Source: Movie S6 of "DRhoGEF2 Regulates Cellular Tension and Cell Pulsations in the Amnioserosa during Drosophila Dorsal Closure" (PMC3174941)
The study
The authors lower or raise the level of DRhoGEF2, an upstream regulator of Rho signalling, in living Drosophila embryos, and examine cell shape, mechanics and dynamics in the amnioserosa, the single layer of polygonal cells covering the dorsal region of the embryo before dorsal closure.

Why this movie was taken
It is the overexpression member of a set of three long movies (the others are wild-type and DRhoGEF2 maternal mutant) covering germ-band retraction. Genotype: UbiCadh-GFP, c381Gal4/UAS-DRhoGEF2. The c381 GAL4 driver is expressed in the entire amnioserosa from stage 12 and drives extra DRhoGEF2 there. The marker is E-cadherin-GFP, expressed ubiquitously, which outlines cells; it is shown in grey. Single panel, time-lapse confocal microscopy, probably projections of Z-sections. One frame every 10 min, 0 to 500 min, with the clock printed at top left. No scale bar is given, and the embryo's orientation is not stated.

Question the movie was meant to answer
What do the shape and size of amnioserosa cells, and the area of the whole tissue, look like over time during germ-band retraction when DRhoGEF2 is overexpressed in this tissue?

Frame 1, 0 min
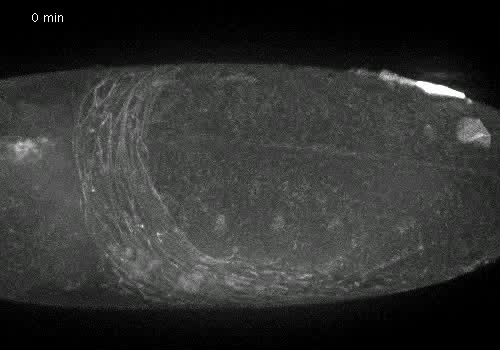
The amnioserosa is still folded around the end of an extended germ band, so retraction has barely begun, if at all. E-cadherin-GFP marks the adherens junctions joining its squamous cells. Here those junctions run as long, closely spaced, nearly parallel lines in a crescent bent around the germ-band tip and continuing along one flank, so the cells are very elongated along the crescent. The broad, finely textured tissue inside the curve is the germ band, folded over the dorsal side; its tip points toward what is probably the head. The faint line along it is probably the ventral midline, and the row of diffuse spots near one edge may be tracheal pits.

Normally, as the germ band retracts, the amnioserosa unfolds over the dorsal surface and its cells shorten into broader polygons. Work in other embryos shows that the tissue assists retraction, partly by pulling on the germ band.

DRhoGEF2 activates Rho1, which promotes actomyosin contractility through Rho kinase. The experiment asks whether extra DRhoGEF2 in the amnioserosa changes how its cells relax and spread, and how large the tissue becomes. Because c381 drives expression from stage 12, excess protein may only now be accumulating, so this elongated state is probably close to a normal starting point.

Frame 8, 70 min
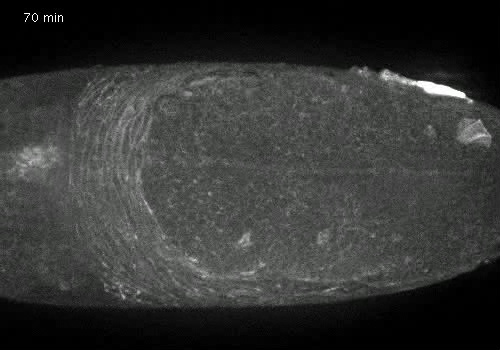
The germ band has not visibly uncovered the dorsal side in 70 min: its tip sits almost where it did, even slightly further forward, and the amnioserosa still wraps it as a crescent. The wild-type embryo of the set waits about as long in this state, so the wait itself need not reflect extra DRhoGEF2. The amnioserosa cells remain stretched along the curve, with junctions now running more evenly parallel; the crescent in front of the tip is at most slightly wider. The first hint of relaxation is confined to one anterior corner, where a few junctions have just become shorter and brighter with E-cadherin.

The germ band is moving internally, however. The lateral spots become brighter and more compact, as expected if tracheal pits are constricting apically and concentrating E-cadherin. They also shift away from the tip and their spacing grows steadily by about a third, so the folded flank is lengthening, perhaps as tissue further back begins moving around the posterior end. The midline and the pits have drifted together toward one flank while amnioserosa appears along the opposite one, so the embryo has probably rolled slightly; that makes apparent changes in flank width unreliable.

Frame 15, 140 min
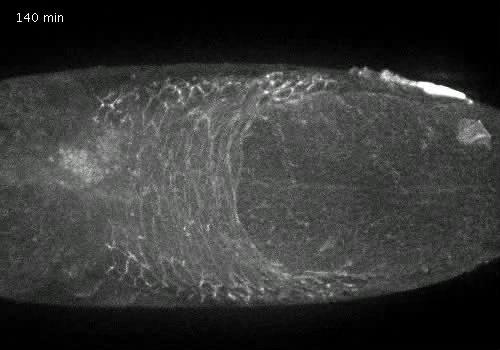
Germ-band retraction is now clearly under way. The tip withdraws from the head end, slowly at first and about twice as fast after 100 min, and a lateral tracheal pit travels back with it while fading. This direction supports the earlier head-tail assignment.

The amnioserosa unfolds into a broader band behind the head, but its cells do not change uniformly. Centrally they remain stretched across the embryo, although their junctions are more widely spaced, so they are broadening. On both flanks, smooth parallel junctions give way to short, zigzag, E-cadherin-bright ones with bright vertices, first at one anterior corner and then along both sides. These cells are probably shortening from their elongated state; surface curvature exaggerates how compact they look.

Extra DRhoGEF2 therefore does not block the onset of retraction or unfolding. Shortening that starts on the flanks also occurs in the wild-type movie of the set, so this order is normal. The brightness could reflect excess Rho1-driven actomyosin tension, or simply cadherin packed into less membrane as cells shorten. The anterior border retreats centrally too, so the exposed tissue grows less than the tip's travel suggests.

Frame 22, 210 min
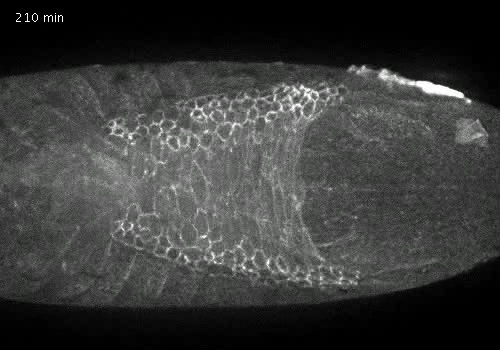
The germ band continues to retract, at roughly half its earlier pace after about 180 min, and its rounded tip flattens against the amnioserosa. Amnioserosa cells are relaxing from the flanks inward and, centrally, from the head end backward. Flank cells have become small, rounded polygons with continuous, bright E-cadherin outlines, two to four rows deep. Some larger oval cells have appeared between the flanks anteriorly, while those bordering the germ-band tip remain thin and stretched across the embryo.

Both lateral borders move toward the midline, so the visible tissue narrows as it lengthens. Movement from both sides argues against simple rolling. The flank cells now face the viewer more directly yet remain compact, so their small apices are not just a curvature effect. In the wild-type movie, flank cells late in retraction are broader and less rounded, and the tissue stays wide. Excess Rho1-driven actomyosin contraction is therefore a plausible reason that these cells stay small, though contractility itself is not visible here.

Grooves, probably segmental, are deepening in the flanking epidermis, consistent with normal patterning continuing outside the amnioserosa.

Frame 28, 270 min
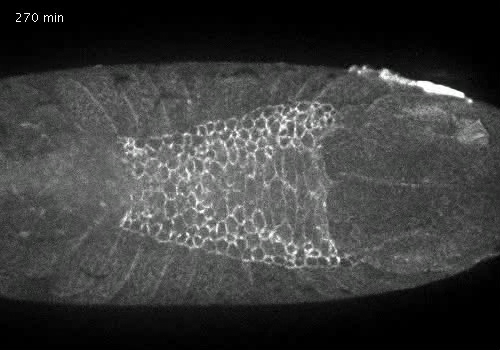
The amnioserosa cells continue to change from stretched to polygonal. Rounded, E-cadherin-bright polygons now meet across the anterior part, and the change spreads backward, leaving cells elongated across the embryo in the central part of roughly the posterior third. The germ-band tip barely moves until about 230 min, then withdraws modestly by 260 min and stops, while its border with the amnioserosa straightens.

Meanwhile both lateral borders keep moving inward and the posterior corners draw forward, so narrowing more than offsets the withdrawal: the visible tissue area falls by about a seventh even as retraction proceeds. The newly shortened central cells stay small too, so compactness is no longer confined to the flanks. In the wild-type movie the tissue is still about four-fifths of the embryo's width when retraction ends, so narrowing this early is abnormal. Extra DRhoGEF2 probably raises Rho1-driven actomyosin tension throughout the sheet, shrinking apices and drawing in the neighbouring epidermis. Loss of cells from the surface could also contribute, but I cannot identify one here. Segmental grooves continue to sharpen in the epidermis.

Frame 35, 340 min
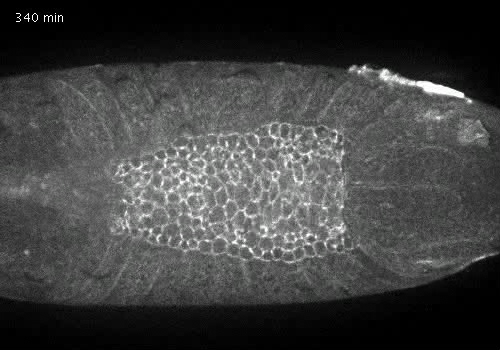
The amnioserosa cells beside the germ-band tip now shorten too, so the sheet becomes a nearly continuous field of polygons, with only a few mildly elongated cells left there by 340 min. The germ band hardly retracts until about 320 min, then withdraws faster as these last cells shorten. That timing fits mechanical coupling between them but does not show which drives which.

Both lateral borders move inward as the flanking epidermis advances dorsally, one side much more than the other. The germ-band midline drifts the same way, so slight rolling probably explains part of the asymmetry. While the germ band pauses, narrowing continues, and visible tissue area falls by about 5-10% to a minimum around 300-310 min; it then recovers much of that loss as retraction resumes and more length is exposed.

Apical sizes are uneven: rounded cells line the borders, while interior clusters stay tiny, with bright E-cadherin. Extra Rho1-driven contractility could produce this, but 10-min sampling cannot separate lasting constriction from pulsing.

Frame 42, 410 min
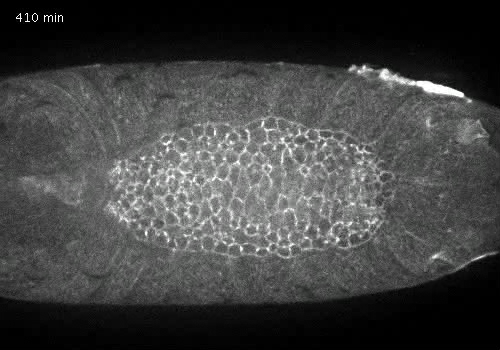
The germ band withdraws steadily over this interval, and the exposed amnioserosa now grows by about a fifth. It lengthens by about a quarter. Its greatest width hardly changes, while its anterior half broadens. The straight posterior border becomes rounded, but that end is still blunt, so the outline is not yet the eye shape of completed retraction; sustained dorsal closure is not visible.

From about 370 min, small, dim polygonal cells appear behind the straight, E-cadherin-rich border, which then breaks up. These are probably amnioserosa cells that had been tucked beneath or against the germ-band tip and are now exposed, so the area gain need not come from cell expansion alone.

Interior cells enlarge only slightly on average, although some central ones are large, with fainter outlines, perhaps as cadherin spreads along longer junctions; border and anterior cells stay compact. Excess DRhoGEF2 therefore does not hold every apex equally small. Border cells are also smaller than interior cells in the wild-type movie, so this gradient is at least partly normal rather than evidence that tighter cells stretch weaker neighbours.

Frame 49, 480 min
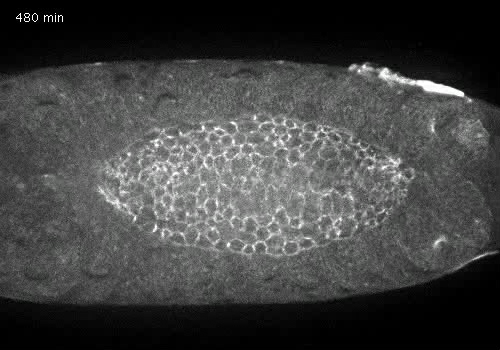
The germ band finishes most of its retraction. The posterior end of the amnioserosa moves back steadily, then hardly at all after about 460 min. Paired E-cadherin-rich arcs on either side behind it, probably forming posterior spiracles, hold their position along the body, although one drifts toward the dorsal midline; this also suggests the last segments are nearly in place.

The amnioserosa lengthens by about a tenth while its greatest width barely changes, so dorsal closure is still not evident. Both ends taper to points as flanking epidermis converges there, giving the tissue its eye-shaped outline and offsetting much of the lengthening. The segmental grooves around it also flatten.

Cells remain small and bright along the borders and crowd into the posterior corner, while faint central cells become somewhat larger. Smaller border cells are also seen in wild type, so the contrast alone does not show uneven tension; what stands out against wild type is that the whole sheet is narrow and its cells compact. Occasional tiny bright rings could be cells pulsing or leaving the sheet; 10-min sampling cannot distinguish these.

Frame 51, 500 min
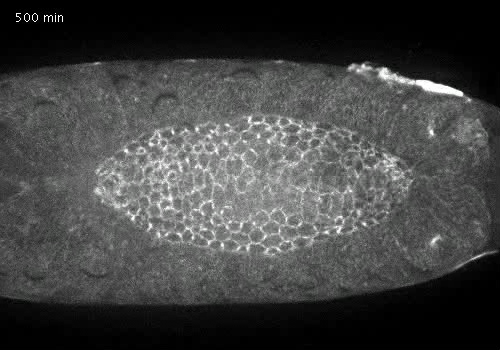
The embryo appears to be resting between germ-band retraction and dorsal closure: the amnioserosa's length and greatest width change by no more than about 1-2% in 20 min, and its posterior tip stays put. Such a pause is normal: in other embryos early dorsal closure lasts about 45 min before net area falls [PMC4656187]. Its cells are still remodelling. A bright anterior cluster tightens by 490 min and then partly loosens, while many cells along one border become more regular polygons. Reversible tightening like this is consistent with pulsatile actomyosin contraction, known from amnioserosa at this stage, though two 10-min steps cannot establish a pulse. The spiracle arcs behind the tissue keep their size, one becoming brighter with E-cadherin.

Over the movie, extra DRhoGEF2 did not stop the cells shortening or the germ band retracting, but left a small, narrow sheet of compact cells, with larger, fainter cells centrally. Excess Rho1-driven contractility fits this. Retraction took roughly six hours, against about two and a half in the wild-type movie of the set. That suggests the slowing comes from the extra DRhoGEF2, although these are single embryos and a difference in temperature or imaging cannot be excluded.

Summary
Germ-band retraction requires the amnioserosa to unfold while its squamous cells shorten from long strips into polygons. DRhoGEF2 activates Rho1, which promotes actomyosin contractility, so extra protein is expected to make these cells resist spreading.

Here nearly all cells stay stretched around the germ-band tip until about 70 min, much as in wild type. Retraction is under way by 140 min, and junctions on the flanks become short, zigzag and E-cadherin-bright. Shortening then spreads inward and backward: rounded polygons cover the anterior sheet by 270 min, and the last cells beside the tip follow by 340 min.

The germ band nearly pauses around 210-230 min and again from 260 to about 320 min. Meanwhile the lateral borders draw inward, and visible tissue area falls by about a fifth from 210 min to a minimum near 300-310 min. Retraction then resumes and, by 410 min, exposes more amnioserosa. The tissue becomes an eye-shaped field by 480 min and stays nearly constant to 500 min, with no evident dorsal closure. Retraction takes about six hours, against roughly two and a half in the wild-type movie.

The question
With DRhoGEF2 overexpressed, amnioserosa cells still change from elongated (0 min) to polygonal, first on the flanks (140 min), then almost everywhere (270-340 min). Most end compact, rounded and E-cadherin-bright, while central cells are larger and fainter (480, 500 min). Visible area increases as the tissue unfolds, dips to about 300-310 min, rises by 410 min, then roughly levels off as added length is offset by tapering ends.

The movie answers the question with the wild-type movie beside it. When retraction ends, the wild-type tissue spans about four-fifths of the embryo's width, against less than three-fifths here, and this tissue's visible area is only about 60-70% as large. Interior cells are roughly 20-30% smaller in area. These figures assume similar magnification or scale by embryo width; segmentation is approximate, and each genotype is one embryo. Early area is unreliable because tissue is folded and curved away.

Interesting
1. The tissue narrows and loses visible area while the germ band is still retracting (210-310 min), whereas wild type stays wide until retraction ends. Early contraction of the sheet could pull in the epidermis and slow retraction. The difference is clear in these two embryos; the cause is a guess. Laser cuts in the sheet during the pause would test whether excess tension holds the germ band.

2. Cells shorten from flanks to centre and anterior to posterior (140-340 min), and border cells stay smaller than central ones (480-500 min). Wild type also shortens from the flanks and has smaller border cells, so these patterns are not in themselves effects of DRhoGEF2. The slower spread and smaller size throughout are the differences. Segmenting several embryos, with myosin imaged every few seconds, would show whether contractility is raised evenly.

3. Small, dim cells appear behind the bright posterior border as it breaks up (370-410 min). They are probably amnioserosa cells hidden beneath the germ-band tip, so exposure may add to apparent tissue growth. I am moderately sure. Deeper Z-stacks with an amnioserosa nuclear marker would show whether they were there earlier, and counting those nuclei would separate exposure from cell expansion.

